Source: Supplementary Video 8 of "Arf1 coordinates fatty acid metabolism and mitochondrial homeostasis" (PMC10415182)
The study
The authors work in budding yeast and in HeLa cells. They use mutants, deletions and organelle-anchored versions of Arf1, a regulator of vesicle formation at the Golgi, to ask what it does in mitochondrial dynamics and fatty acid metabolism.

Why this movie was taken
It is one of four matched yeast movies (wild type and ARF1 deletion, each at 23 °C and 37 °C) used to count mitochondrial fusion and fission. This one is the ARF1 deletion strain (∆yarf1) at 37 °C; cells were generally shifted from 23 °C to 37 °C for 30 min beforehand. Mitochondria are marked by the mitochondrial protein Tom70 fused to mCherry, shown in grey on black; nothing else is labelled. Arrows added by the authors mark events: yellow for fusion, white for fission, as in the printed key. Yeast movies were recorded over 2 min; the frame interval is not given and no clock or scale bar is visible in the frames supplied. The first and last frames look different, so the file may show more than one cell or field; this is unsure.

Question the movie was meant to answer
Do mitochondria fuse and divide in cells without Arf1 at 37 °C, and how often and where?

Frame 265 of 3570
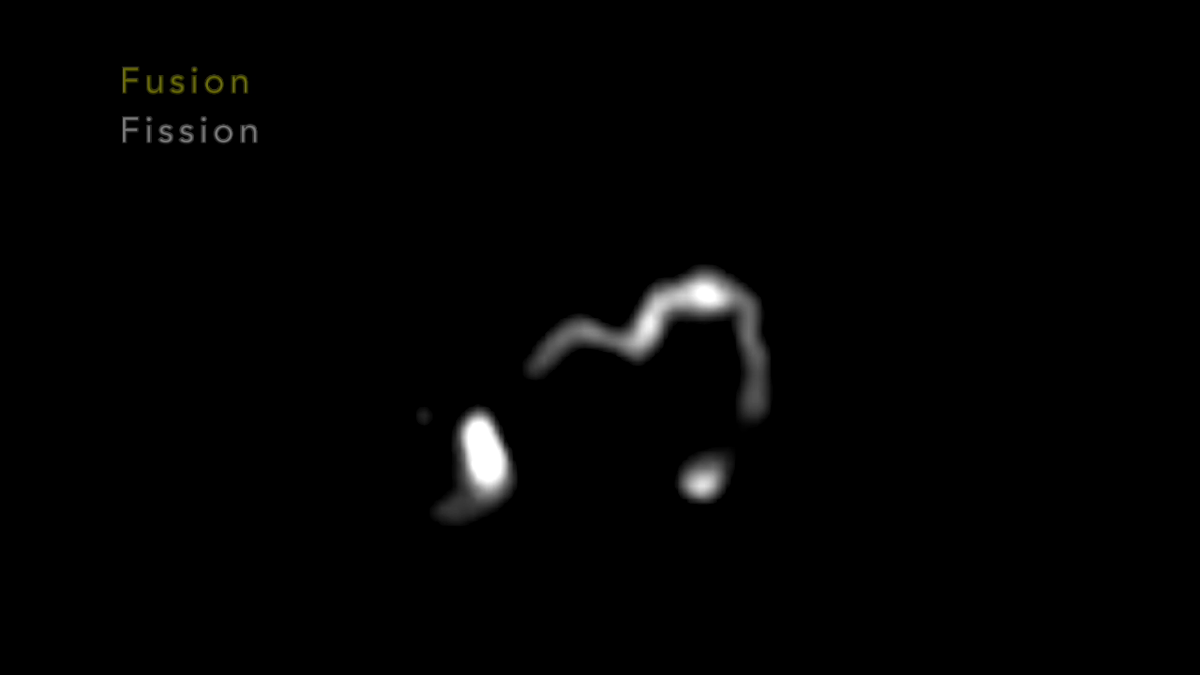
Budding yeast keep their mitochondria as branched tubules, usually beneath the cell cortex, and continually remodel them. From other work, Fzo1 fuses outer membranes and Mgm1 inner ones, with Ugo1 coupling the two, while the dynamin Dnm1, recruited by Fis1 and Mdv1, constricts and cuts tubules, often where the ER wraps them. Arf1 is best known for recruiting coats to Golgi membranes; this cell lacks it, so the movie asks whether fusion and fission still occur at 37 °C. Tom70 sits in the outer membrane, so the label reports outer-membrane shape and continuity, not whether inner membranes or matrix have joined.

At this moment the mitochondria are partly tubular and partly compact. One long tubule bends in an arc, probably along the unlabelled cortex, and carries a brighter, thicker stretch that could be a local swelling, folded membrane or overlapping tubules. Near one end lies a small rounded mitochondrion, apparently separate, although a link outside the focal plane could be missed. Beyond the other end, a much brighter compact body with a faint tail suggests clumped or stacked mitochondrial membrane. No event is marked yet, so these gaps cannot be read as recent fissions, and one frame cannot attribute this shape to Arf1 loss.

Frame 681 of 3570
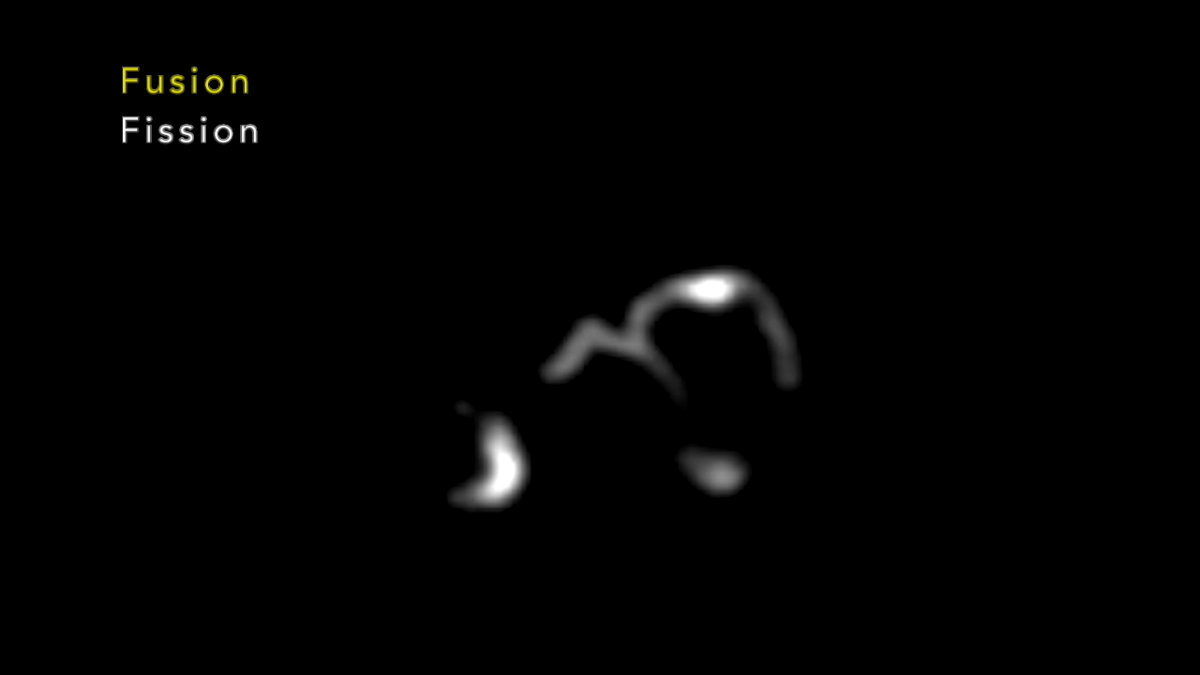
Mitochondria without Arf1 can still send out a branch and join a neighbour at 37 °C. Where the authors mark fusion, the bend of the long tubule puts out a thin branch and the small rounded mitochondrion becomes drawn out towards it; together they form a continuous thread across the whole gap, weakest at first beside the bend and then more even. The bend dims as the thread forms and brightens when it breaks, so membrane was probably drawn out of a fold or a branch seen end-on, perhaps pulled along actin or by a moving ER contact.

The link lasts only about six recorded images. It breaks beside the rounded mitochondrion, returns as a much fainter thread for about one image and is then lost, leaving a persistent stub and a three-way junction. Brief fusion followed by scission explains this best, although contact without membrane merger, or a thread drifting out of focus, is not excluded; no fission mark is visible here. Tom70 cannot show whether contents mixed. Meanwhile the compact body has opened into a crescent, suggesting that it is a bent or rotating tubule rather than a fixed clump.

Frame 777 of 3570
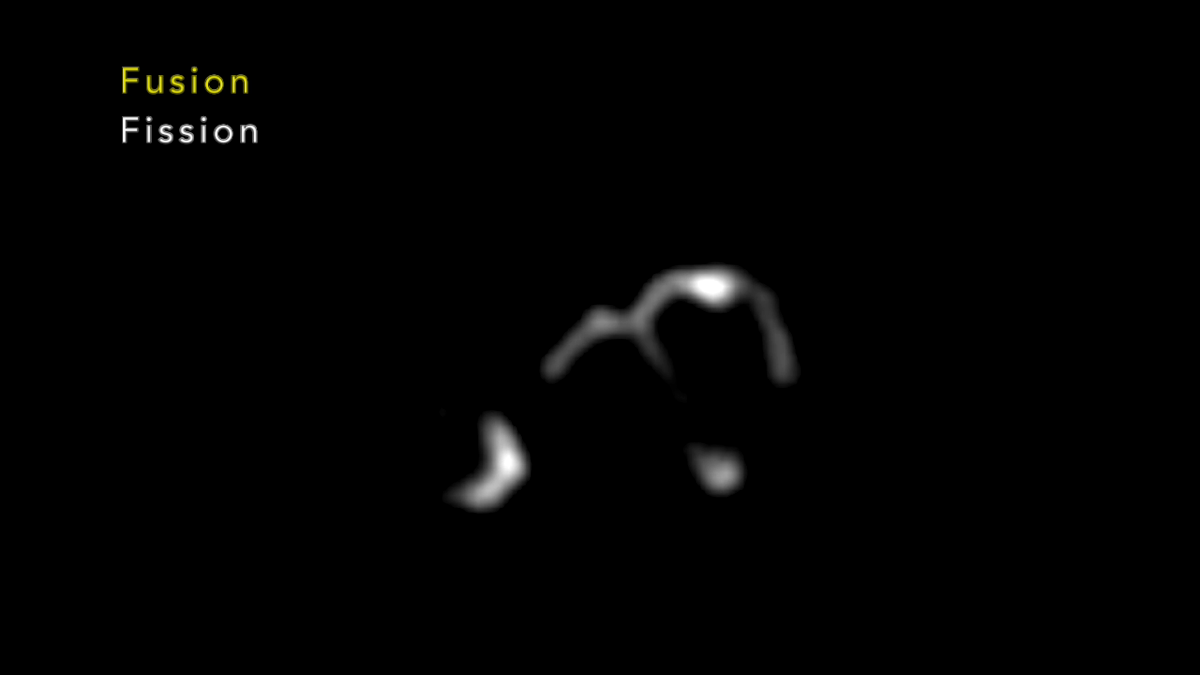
The network keeps its connections over this interval: the three-way junction and its side branch persist, and the rounded mitochondrion shows no clear rejoining or new break. A junction this stable suggests the branch is continuous with the main tubule rather than merely lying across it. The branch's faint tip flickers in and out, and the rounded mitochondrion first loses its taper, then again shows a small point facing the branch. This leaves open a very thin link or tether below detection, so the earlier separation is not secure evidence of scission; small shape changes or movement through the focal plane would look similar.

The crescent sharpens into a kinked, two-armed form and its brightest part dims somewhat, supporting the view that it is a flexible tubule seen partly end-on or folded, probably bending or turning under cytoskeletal or membrane contacts. A faint speck beside it fades, more likely leaving focus than fusing. The long tubule's bright stretch stays in place, so it is a lasting local feature.

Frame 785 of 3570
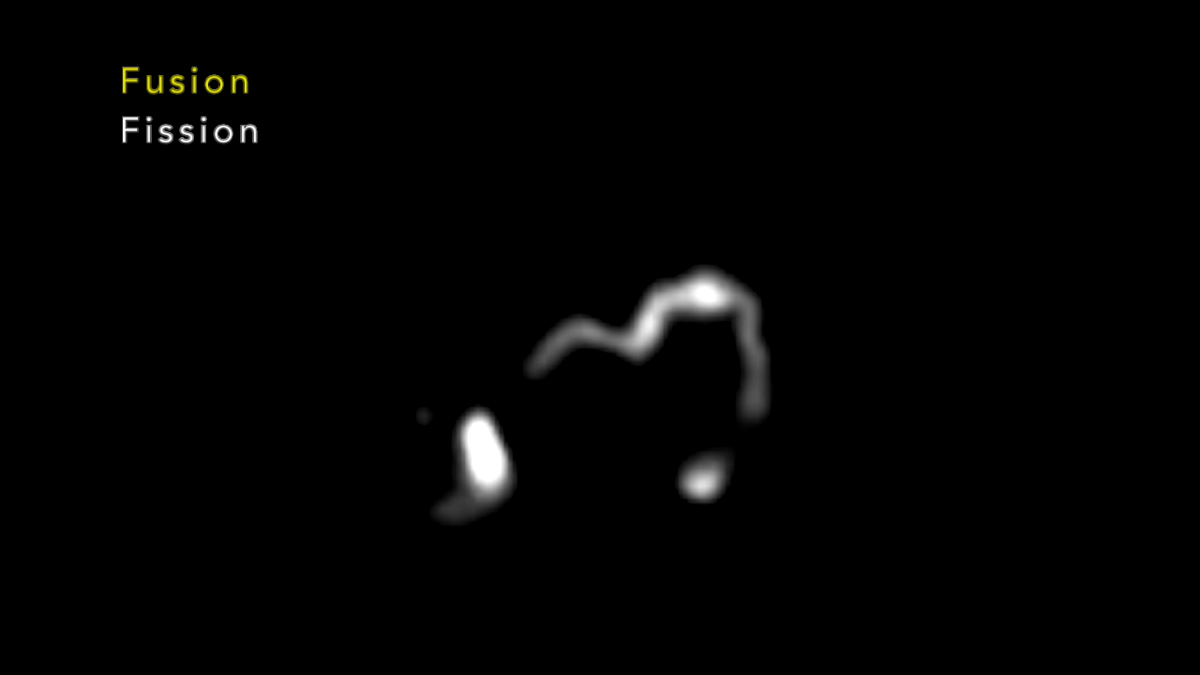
The mitochondria probably did not remodel here; the movie seems to have returned to its starting state. In a single step the side branch and three-way junction vanish, the bend brightens, the two-armed tubule becomes the very bright compact body with a faint tail, and the speck beside it reappears. Nothing changes afterwards. Branch retraction could explain the brighter bend, but separate mitochondria would hardly all revert together to the arrangement first described, so a replay or edit fits better. The lost branch should therefore not be counted as fission or retraction, and no event is marked.

This starting state does add one detail: the small mitochondrion's faint taper points toward the nearby free end of the long tubule, not toward the bend that later sends out the branch. This may be a remnant or tether of an earlier link with that end, or just its shape; Tom70 shows no continuous membrane across the gap.

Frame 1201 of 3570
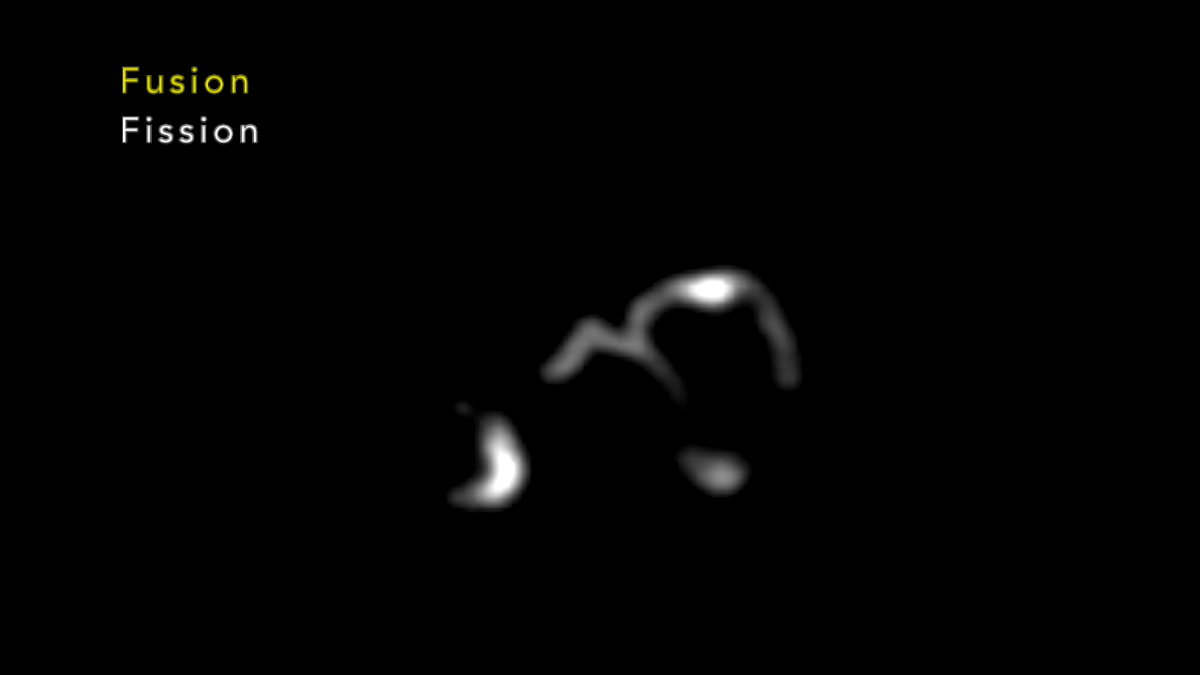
Mitochondria lacking Arf1 part at the site where they have just met. The branch re-emerges from the bend in the same sequence as before, confirming the replay, and the authors now mark fission at this site. The mark appears before the branch does, so it anticipates the event: beneath it the branch and the drawn-out rounded mitochondrion first complete a continuous bridge, which then breaks beside the rounded mitochondrion. This supports brief fusion followed by scission. Both marks belong to one encounter and should not be counted twice.

Dnm1 probably cut the bridge, although tension could have snapped so thin a thread. The moment of scission is uncertain, because the thread returns faintly for about one recorded image after its first break. A bridge this thin can evidently fall below detection without being cut, so the final loss is the better candidate. The remaining branch then shortens while the bend brightens, as if membrane were gathering there. By the end the branch has lengthened again and the rounded mitochondrion tapers toward it, without visible rejoining, so a tether too thin to detect remains possible.

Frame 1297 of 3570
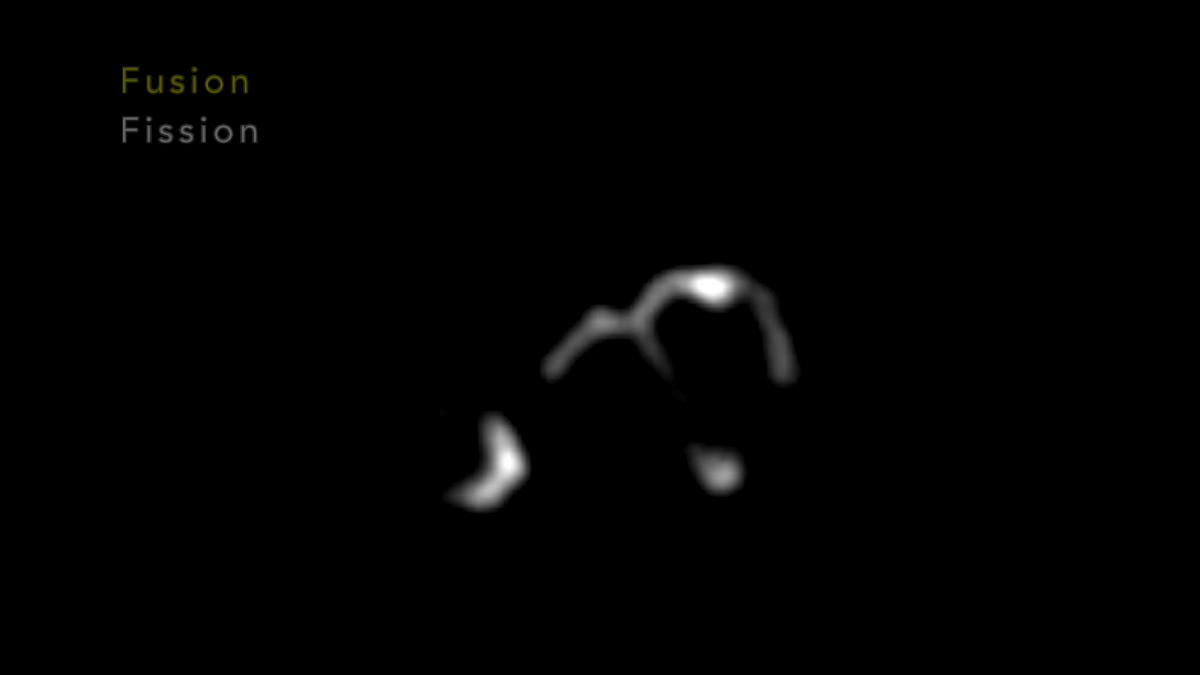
Mitochondria without Arf1 settle here after their brief encounter, with no new mark or clear rejoining. This appears to be the replay of the quiet stretch already described, so it is not independent evidence of stability. The side branch and three-way junction persist, while the kinked tubule opens its two arms again.

One detail matters for the marked fission: a very faint spot comes and goes just beyond the branch tip, roughly in line with the point on the rounded mitochondrion. It could be the dim end of a continuous thread, a scrap left after scission, or noise near detection. Partners that stay aligned could be held by a residual tether or a shared ER or actin track, so complete separation is likely but unproven.

The key is fading, so this cell's sequence is probably ending. Its tally is one fusion and one fission, showing that neither process strictly requires Arf1 if the authors' calls are right; one cell cannot show whether their rates are normal.

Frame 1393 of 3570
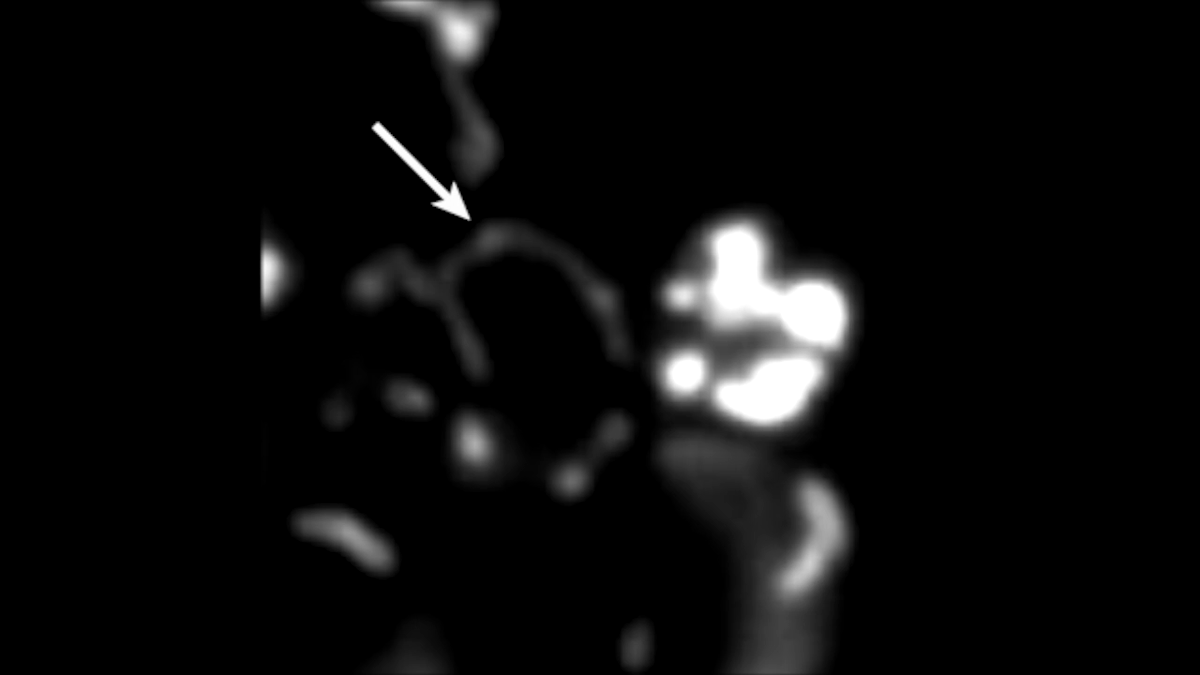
A second recording of cells lacking Arf1 starts here, announced by a title card, so the new arrangement is not remodelling of the first cell. The authors already mark a fission at the crest of a thin, arched tubule. The crest is still continuous beneath the mark, so the mark probably anticipates a cut there rather than reporting one already made. A separate tubule ends in a swollen tip facing the crest, but a dark gap lies between them and nothing shows that the two were ever joined.

The arch also has a three-way junction and a side branch, which here still reaches a rounded mitochondrion, so branching is not peculiar to the first cell. Several small, separate mitochondria lie around it, though out-of-focus links could join some. Beside it, probably in another cell, very bright Tom70 forms clumps, while diffuse signal nearby may be out-of-focus or mislocalised marker. Mitochondrial shape and marker level therefore vary widely, and neither can be attributed to Arf1 loss without the matched wild type.

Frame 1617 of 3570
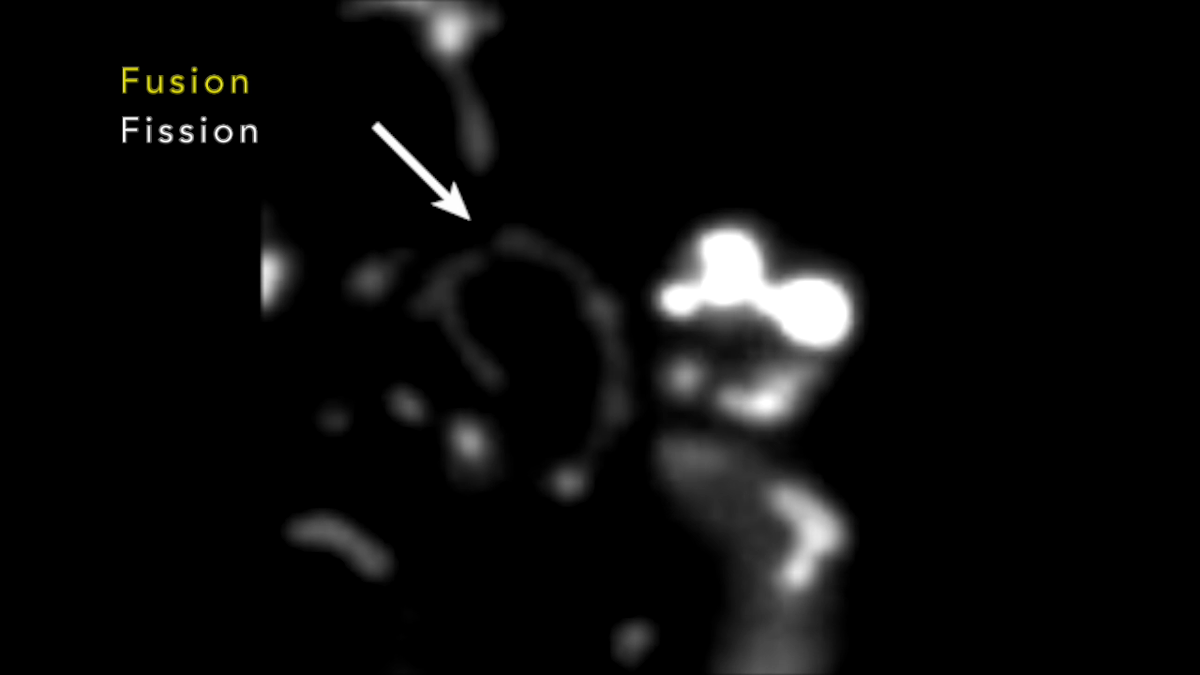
The arch is coming apart at its crest, just after its far arm gains a new partner. The crest stays faint but continuous for most of the interval. Then, within one recorded image, the far arm spans the gap to the small two-lobed mitochondrion while the crest is still as continuous as before; in the next image the crest dims to a fine neck beneath the mark. Join first, then thinning, is the order to expect if the new connection pulled on the arch, but Dnm1 constriction that was already under way would look the same.

The new join looks like fusion, since one continuous outline replaces two free ends, although no fusion mark is shown yet and a link moving into focus would look similar. The nearer lobe also shifts toward the arm, which focus drift alone would not easily explain. On the other side, the side branch's link to a rounded mitochondrion fades close to the limit of detection earlier on, leaving a stub: a possible second, unmarked fission.

In the bright neighbours, a kinked tubule briefly forks and refolds while one clump dims, probably through movement or focus.

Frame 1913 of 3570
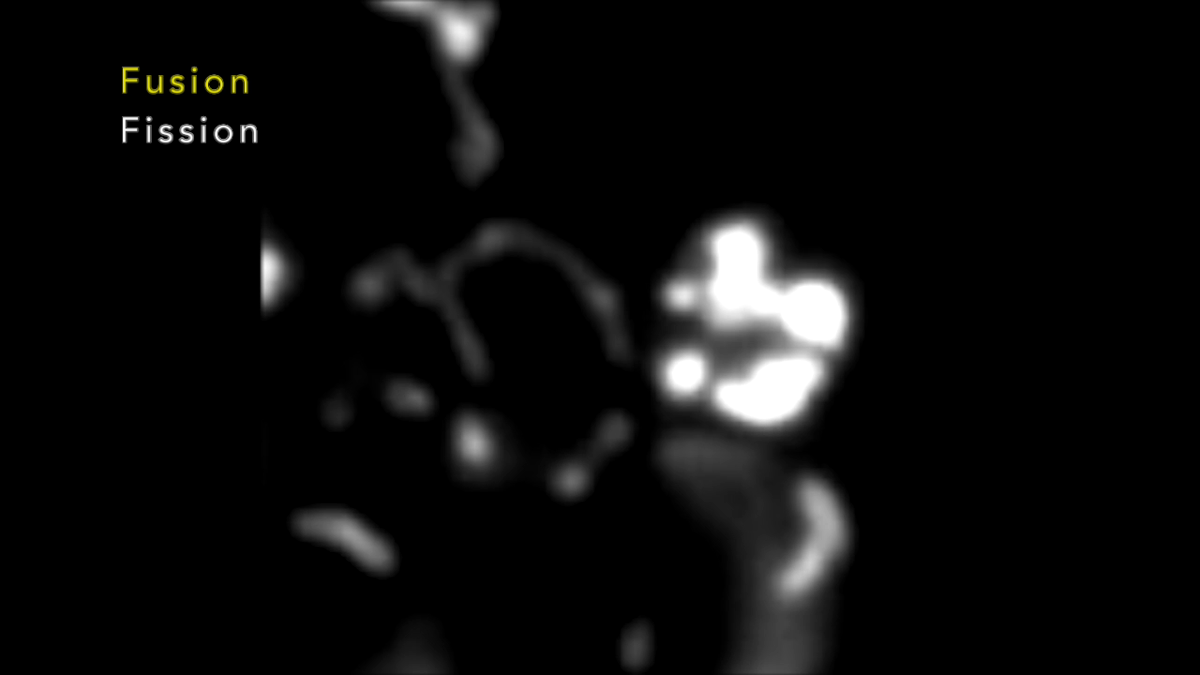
The neck at the crest is lost within the first two recorded images of this interval and the arch then stays cut, which strengthens the case for true fission. Its two ends remain apart and the gap widens, with a short stub left beside the junction, as expected once Dnm1 has severed the membrane. The far arm stays continuous with the formerly two-lobed mitochondrion, which favours fusion over a passing contact, although Tom70 cannot show inner-membrane merger.

The arch's other arm, on the junction side, straightens and lengthens until its tip repeatedly meets a small bright mitochondrion lying just beyond it. This could be docking or an unmarked fusion, but the link flickers and overlap in depth is possible. In the bright neighbouring cell, the kinked tubule resolves into a rod and a round body: an unmarked fission, or a tubule turning end-on.

At the end, the crest, side-branch link, two-lobed fragment and kinked tubule all revert at once to their opening arrangement. As with the first cell, this is a replay, so the rejoined crest is not a fusion and the newly parted far arm is not a fission.

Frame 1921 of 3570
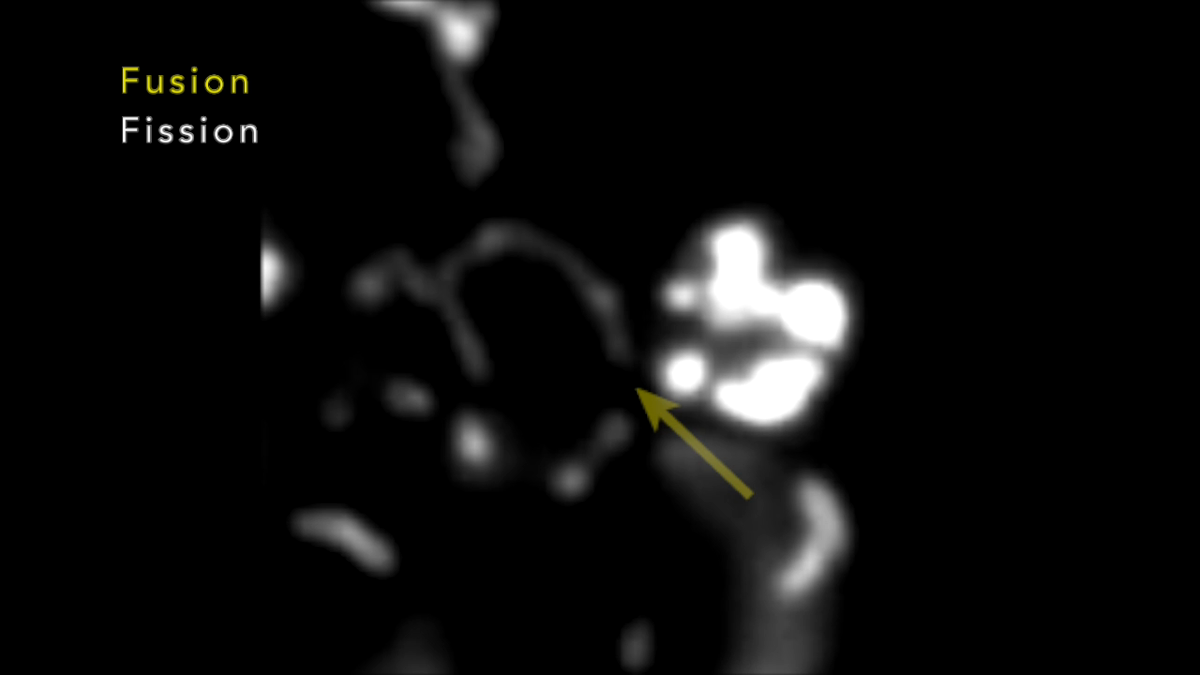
The mitochondria do not change here; the far arm of the arch and the two-lobed mitochondrion are still separate, now with a fusion mark appearing at the gap between them. The mark therefore anticipates a join rather than reporting one already made. It sits where the first pass showed the two becoming one continuous outline, so the authors read that link as fusion, as I favoured, and its absence earlier was not evidence against it. This also supports the replay reading.

The arm's free end and the nearer lobe face each other, so this would be end-to-end fusion, with Fzo1 on both outer membranes probably docking the tips once they touch. Tom70 shows no bridge yet, though a very thin or out-of-focus one could be missed. With the crest cut, this cell would supply one marked event of each kind without Arf1, involving the same tubule at two different sites.

